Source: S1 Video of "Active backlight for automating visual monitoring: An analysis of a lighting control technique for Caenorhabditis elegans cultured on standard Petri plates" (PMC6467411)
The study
The authors build a low-cost imaging box in which a small colour display, covered by a diffuser, lights a Petri dish of C. elegans from below while a camera views it from the opposite side. Camera images are fed back to controllers that set the light of each display dot, aiming at a grey level of 48 in the image.

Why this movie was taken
It is an example of the method running. The large view is the greyscale camera image of a 55-mm dish of nematode agar; worms are seen by transmitted light, with no fluorescent marker. The inset at lower left is not labelled; from the paper's figures it is most likely the light pattern sent to the display. Its colours code light level: black, red, orange, yellow, white from lowest to highest (red is used first, then green, then blue). Strain, worm age, playback speed and scale bar are not given; the control loop samples every 0.11 s.

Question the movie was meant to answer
What happens to the light pattern and to the camera image of the dish and worms while the control is running?

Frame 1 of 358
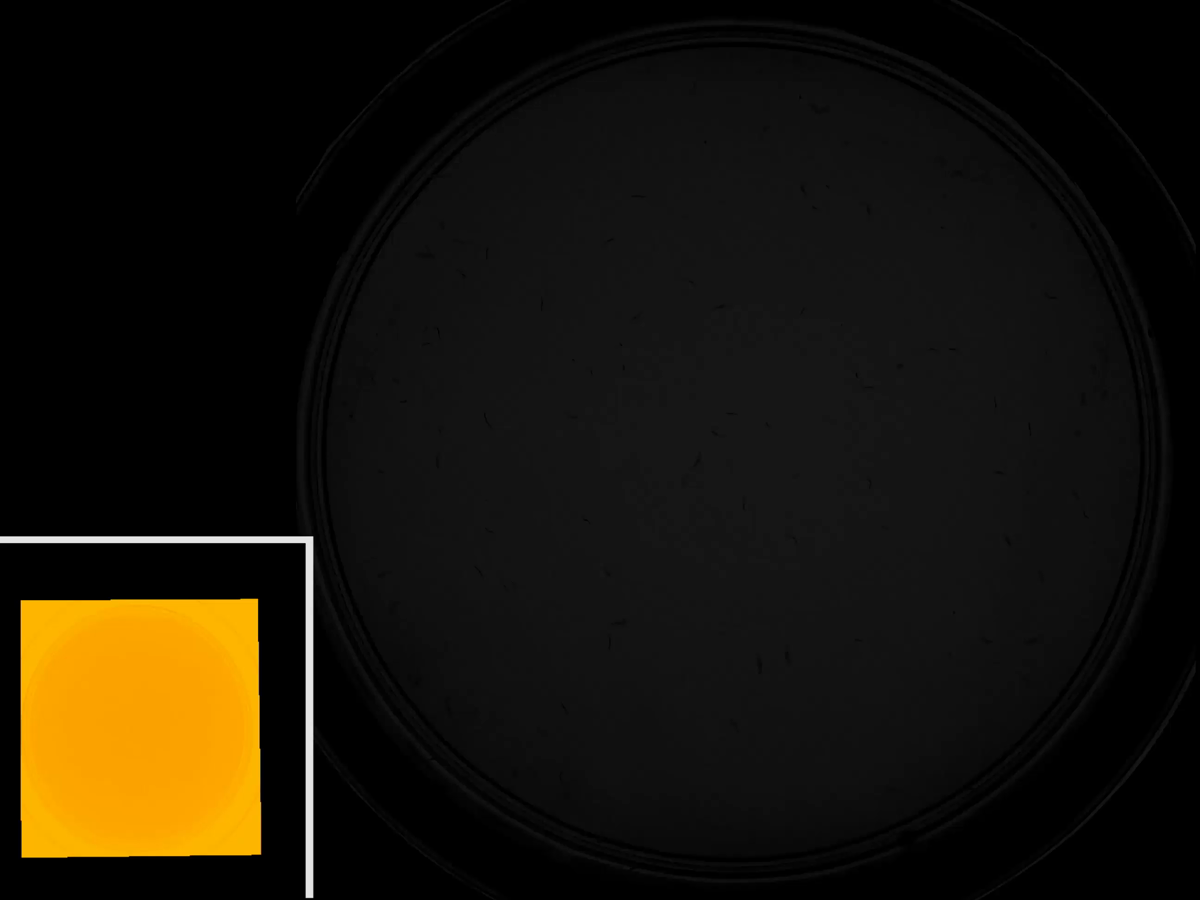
The system is a population of C. elegans living on a plate of nematode agar, lit from below by a display that the camera's own image will adjust. Each worm is a nearly transparent tube that shows up because its curved body and granule-filled intestine scatter and absorb light, so less reaches the camera than through bare agar. Worms crawl by passing dorsoventral bends along the body with their body-wall muscles. In other work they avoid short-wavelength light through the receptor LITE-1, so using red light first probably disturbs them less. The experiment probes whether feedback can hold the dish near grey level 48 as agar, rim and moving worms transmit different amounts of light.

At the start the worms are dispersed across the agar, singly or in small groups, as thin dark streaks barely darker than their surroundings. The dish looks well below target, so the loop has probably not settled. The pattern being sent is already at an intermediate level, slightly lower under the middle and higher toward and beyond the rim, which suggests that it is compensating for light lost there. Faint mottling in the central agar may be a bacterial lawn or worm tracks. One frame cannot show which worms are moving.

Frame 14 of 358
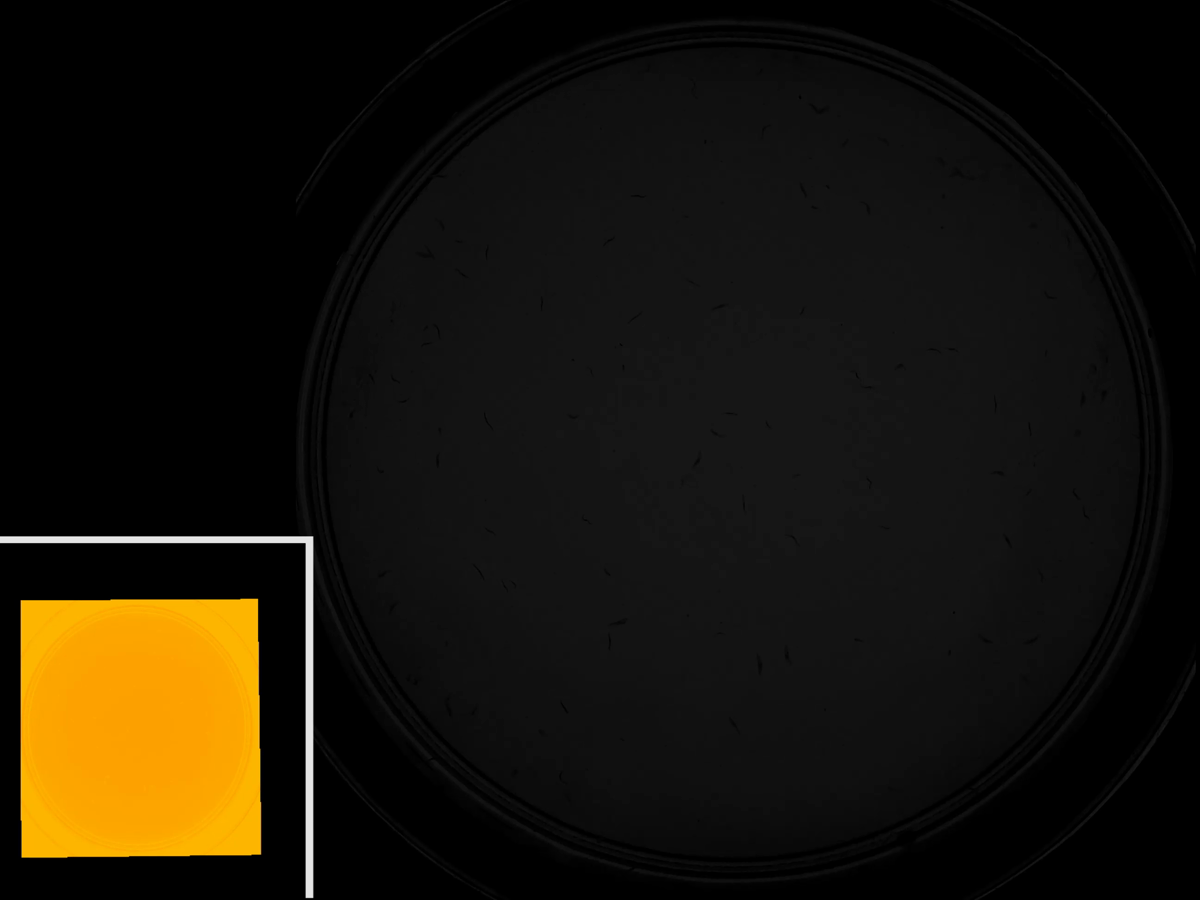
The worms stay in place over this interval. Recognisable streaks, such as the oblique animal near the centre and the neighbouring pair toward the near rim, keep their position and posture. This does not show that they are paralysed or resting. The camera image and the light pattern are the same throughout, apart from compression clearing, so the movie is probably holding a single exposure and no real time may have passed for the animals. The streaks are roughly 1 mm long against the 55-mm dish, about adult size, and adults crawling at a typical 0.1–0.3 mm/s would barely shift even if a second had gone by. More worms and sharper outlines appear near the rim, but this is compression clearing rather than worms arriving or gaining contrast.

The light pattern holds its level, lower under the agar and higher outside it, and the dish does not brighten. The agar averages a grey of about 18 in the video, far below the target of 48, so the loop is not near balance. It has simply not yet acted.

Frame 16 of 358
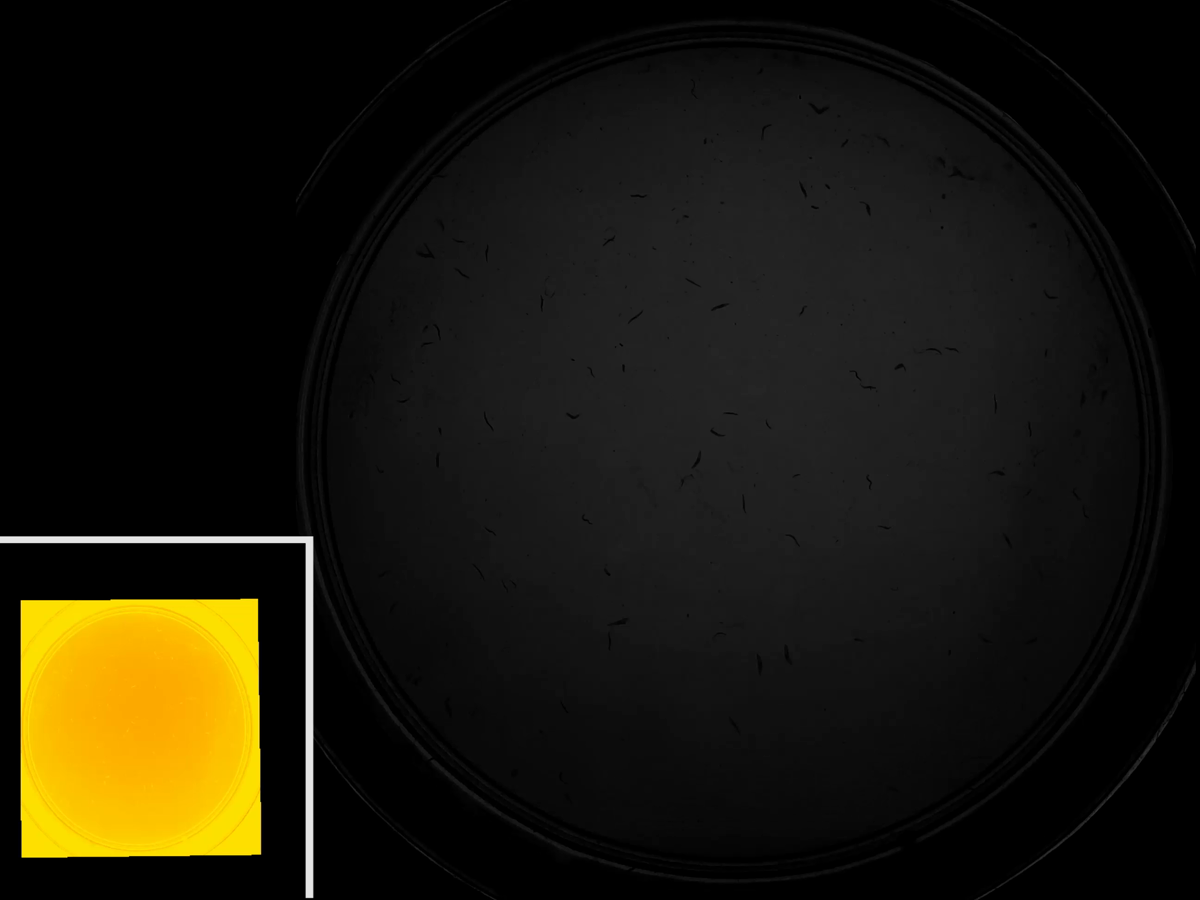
Most worms now stand out because more light reaches them, not because their bodies have changed. In one step the central agar brightens by about half, and a worm's body and gut, which remove a fraction of the transmitted light, now make a larger absolute drop. Curved and straight postures are easy to read, along with small dots that could be eggs, young larvae or debris. Worms along the near rim do not share in this: their agar becomes darker, losing about a quarter of its grey, and the sides dim slightly.

The command rises everywhere in the same step, most beyond the rim, then toward the near rim, and least under the middle. A patch of agar that darkens while its command rises cannot yet be showing that command. The pattern displayed is probably the answer to this image rather than its cause, and the opening image may have been taken under a different start-up light. The extra command toward the dark near rim is what feedback on local error should produce.

The central mottling has smoothed away, so it was probably compression rather than a bacterial lawn. The worms keep their positions and postures, though light avoidance would need more than one step to show.

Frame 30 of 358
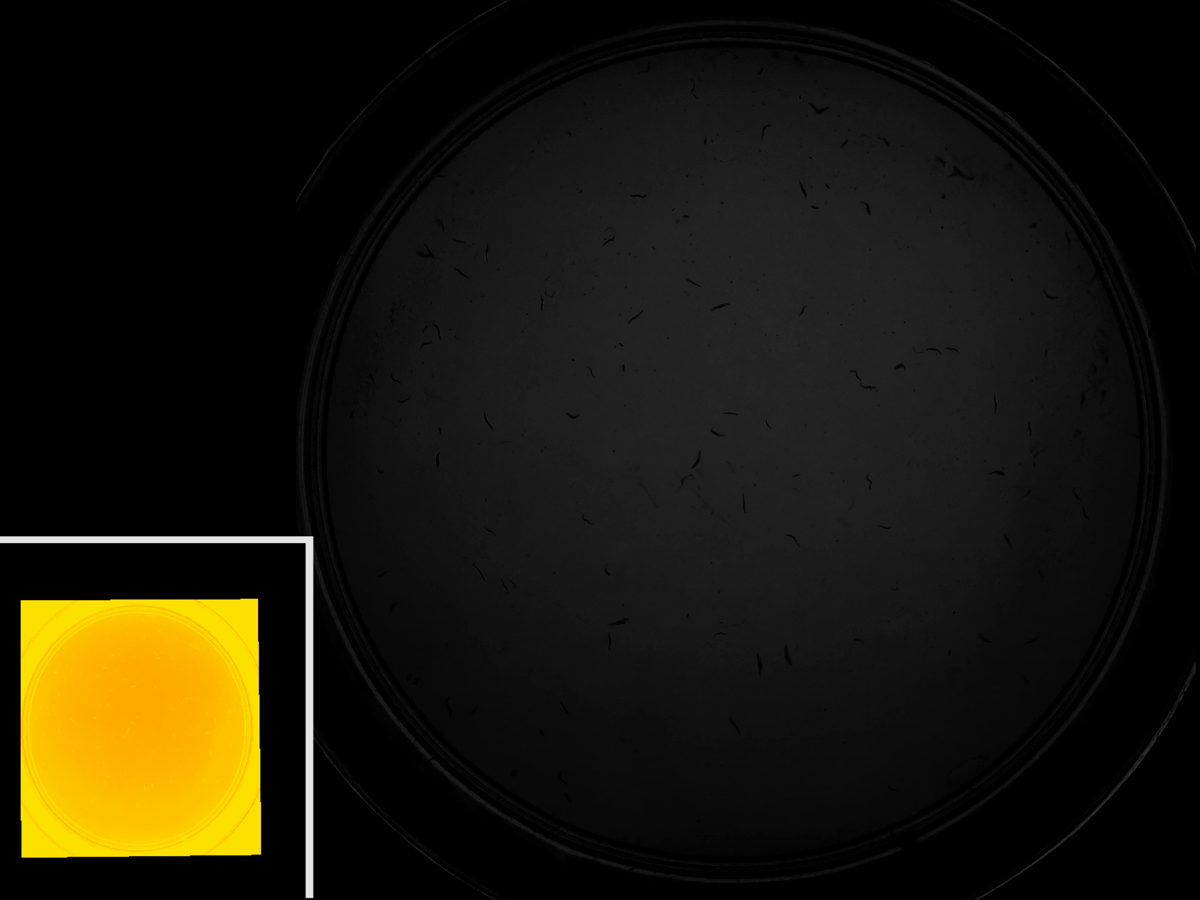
The worms still hold their positions and postures: the bent animals near the far rim, the oblique one near the centre and the pair toward the near rim can all be matched one to one. This says nothing about quiescence or light avoidance, because the whole scene, light pattern included, is unchanged since the last step. The movie is probably holding one camera exposure until the next correction, as it did before frame 16.

The agar keeps its strong gradient, brightest in the middle and only about a third as bright toward the near rim, so worms there are still poorly lit. The pattern keeps its matching shape, higher toward the sides and near rim. Fine bright specks and short streaks in it look a little clearer, but with no new correction this is compression clearing. They are probably local corrections for light blocked by worms or debris. If so, a worm that stays put should gradually receive extra light and lose contrast, though no such fading is evident yet.

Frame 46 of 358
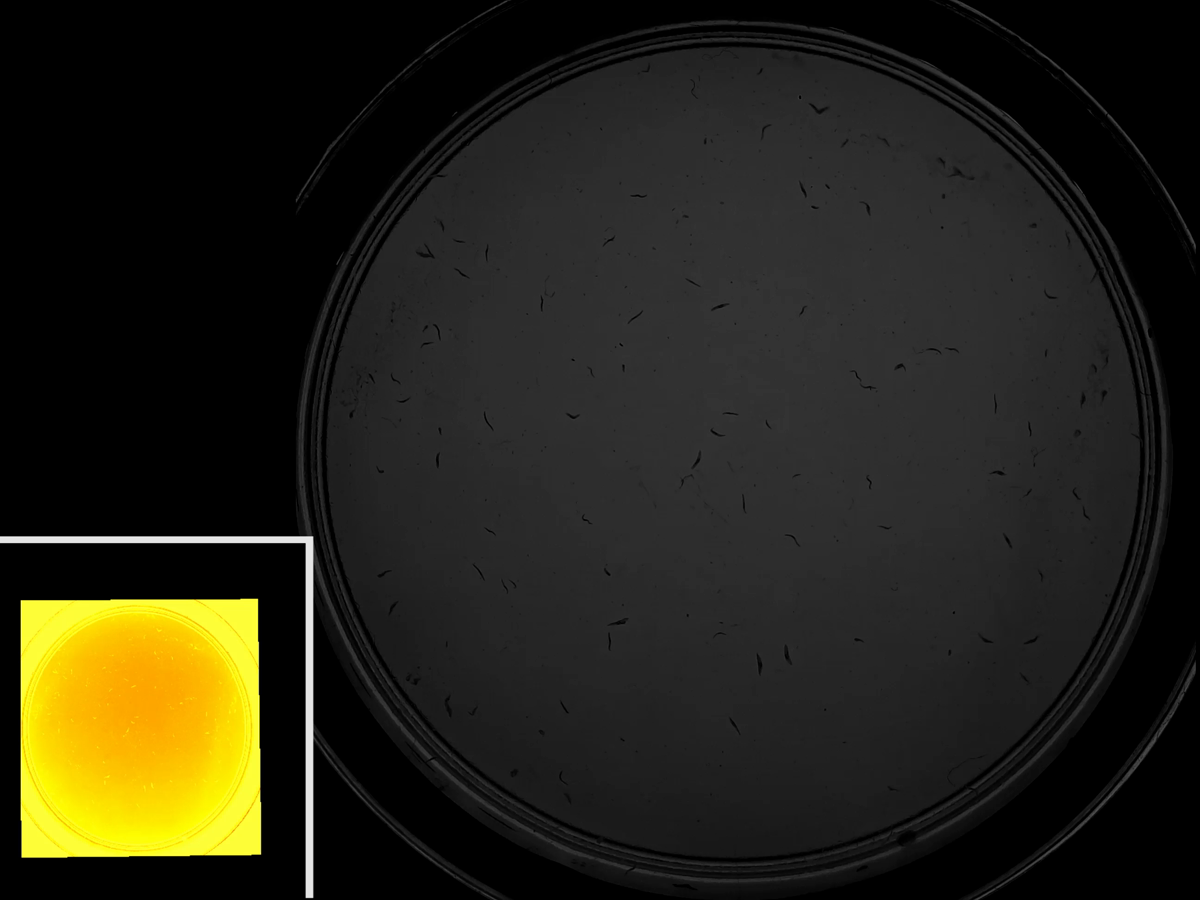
The worms gain light everywhere in two quick steps, but those at the edge still lag behind those in the middle. Agar toward the near rim roughly triples in grey yet remains only about 60% as bright as the centre, with the sides in between. The controller is adding most where the agar is darkest: the command climbs steeply toward the near rim, while under the centre it rises slightly and is then trimmed.

The central agar keeps brightening through that trim. Light spreading from neighbouring dots could contribute, but a delay between a command and its appearance in the camera image would explain it more simply.

By the inset's colour code, the added light beneath the agar is green, with blue beginning beyond the rim. The same group describes setting up such a system so that blue is needed only at opaque zones such as the plate walls (PMC8192789). LITE-1 responds most strongly to shorter wavelengths, so this may disturb the worms little. Across both steps they keep their places and postures.

Bright flecks in the pattern have sharpened and lie over the worms, supporting local correction of their shadows, yet the animals remain dark. Textured patches beside the side rims may be tracks or disturbed agar.

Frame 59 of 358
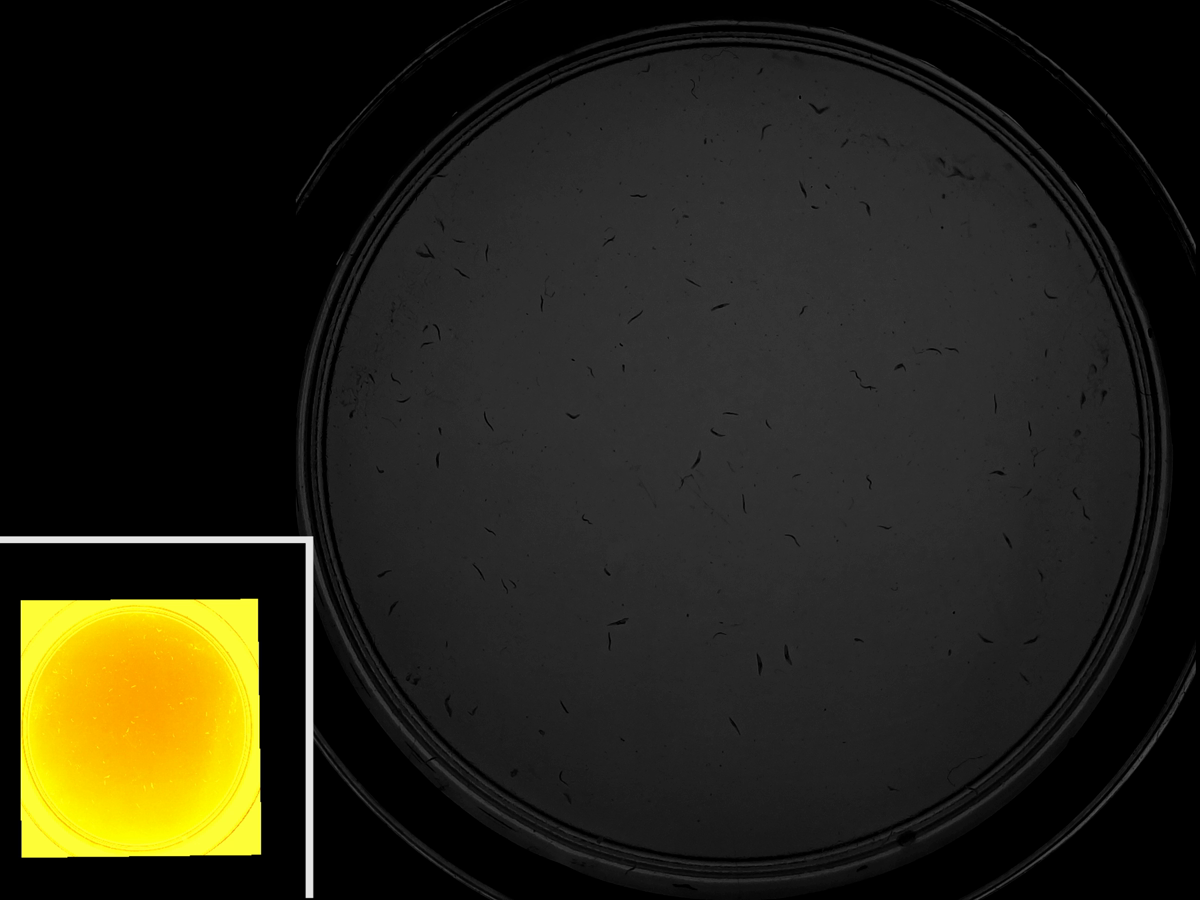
The worms and their lighting do not change over this interval. The bent pair near the far rim, the oblique animals near the centre and the two side by side toward the near rim keep the same places and body bends, but the whole image is unchanged too. This is probably one held exposure between corrections, so it cannot test escape or quiescence. The steps before it, which moved no animal I can follow, are the only comparison available so far.

Fine lines in the agar beside the central worms stay fixed as well. They are probably grooves left by earlier crawling, which would mean some animals were mobile before this.

Agar toward the near rim remains much dimmer than the centre, so the loop is still far from even lighting. The bodies stay dark despite the flecks of extra command over them. The diffuser probably spreads each dot's light wider than a worm, so correction may not be able to erase such a narrow shadow.

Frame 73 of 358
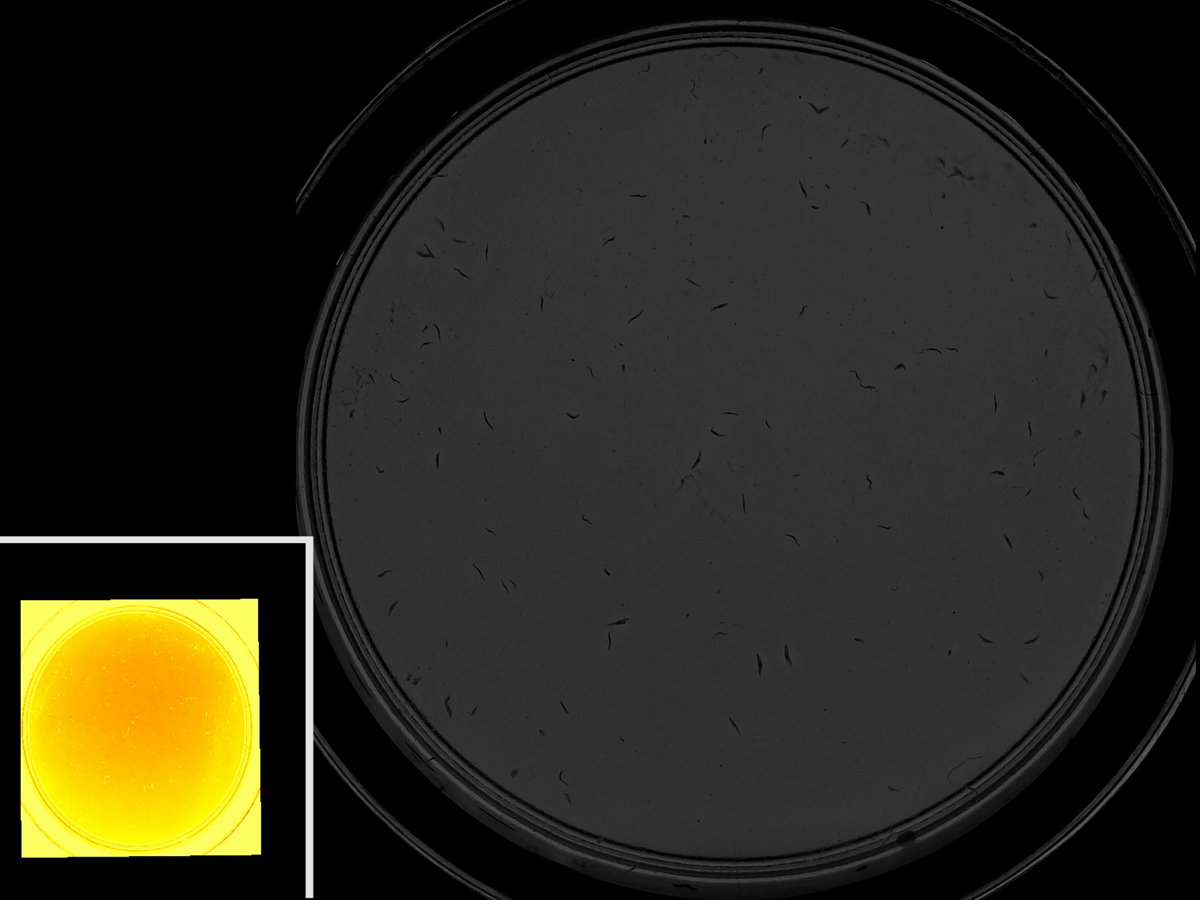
The worms now lie on almost evenly lit agar, so an animal at the dish edge stands out about as well as one in the centre. In one step the near-rim agar rises from a grey of about 28 to 48, while the centre gains only a little.

The command under the agar did not rise to produce this. It dips slightly under the centre and hardly changes toward the near rim. The brightening is therefore probably the delayed effect of earlier increases, so even lighting at this moment does not mean that the loop has settled: light already commanded may still be arriving.

Beyond the rim the pattern has paled, as blue is added where the camera still receives little light. Almost none of that blue appears under the agar, so most worms probably get red and green, though scattered blue could reach those at the edge.

A faint brighter fringe of agar now surrounds many worms, stronger than before. It suggests that the extra light aimed at each shadow spreads past the body through the diffuser, which helps explain why the bodies stay dark. The neighbouring pair and the bent animals keep their places and postures across the step, with no visible escape.

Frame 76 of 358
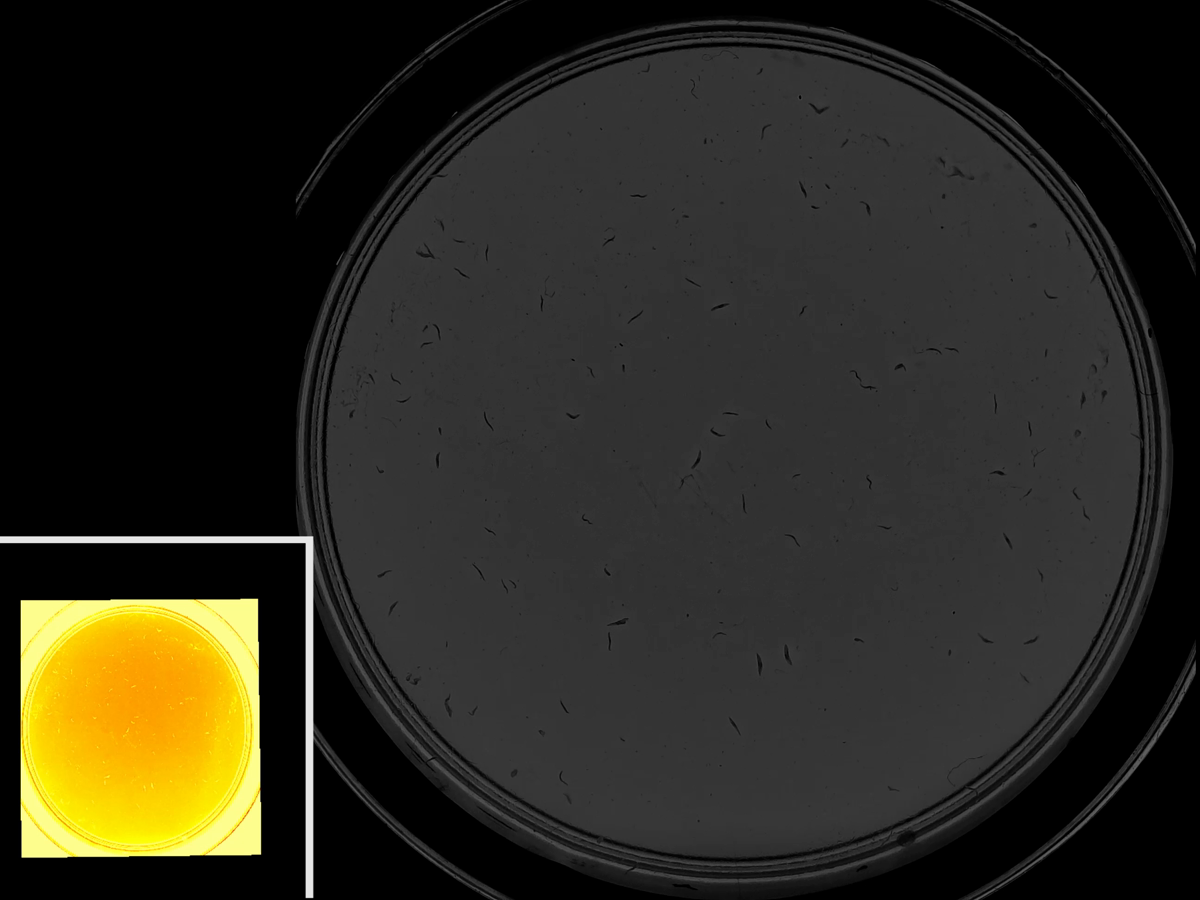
The worms near the edge now get another step of light that the centre does not. Agar toward the near rim becomes about 10% brighter than the centre, reversing the earlier gradient, while the central grey slips slightly.

The command under the agar is already going the other way: green is being cut, most toward the near rim. Light that still rises while its own command falls points to delay in the loop. The camera image appears to follow earlier, higher commands, so the edge is being carried past even lighting. Spill from the pattern beyond the rim could add to this, because more blue is being sent there, where little light returns to the camera. With blue confined to the outside, most worms receive light of longer wavelengths than LITE-1 detects best.

The neighbouring pair, the touching animals and the central group keep their places and bends, but one step is too little to rule out a slower avoidance response. Their bodies stay dark, so the correction is still not cancelling their shadows.

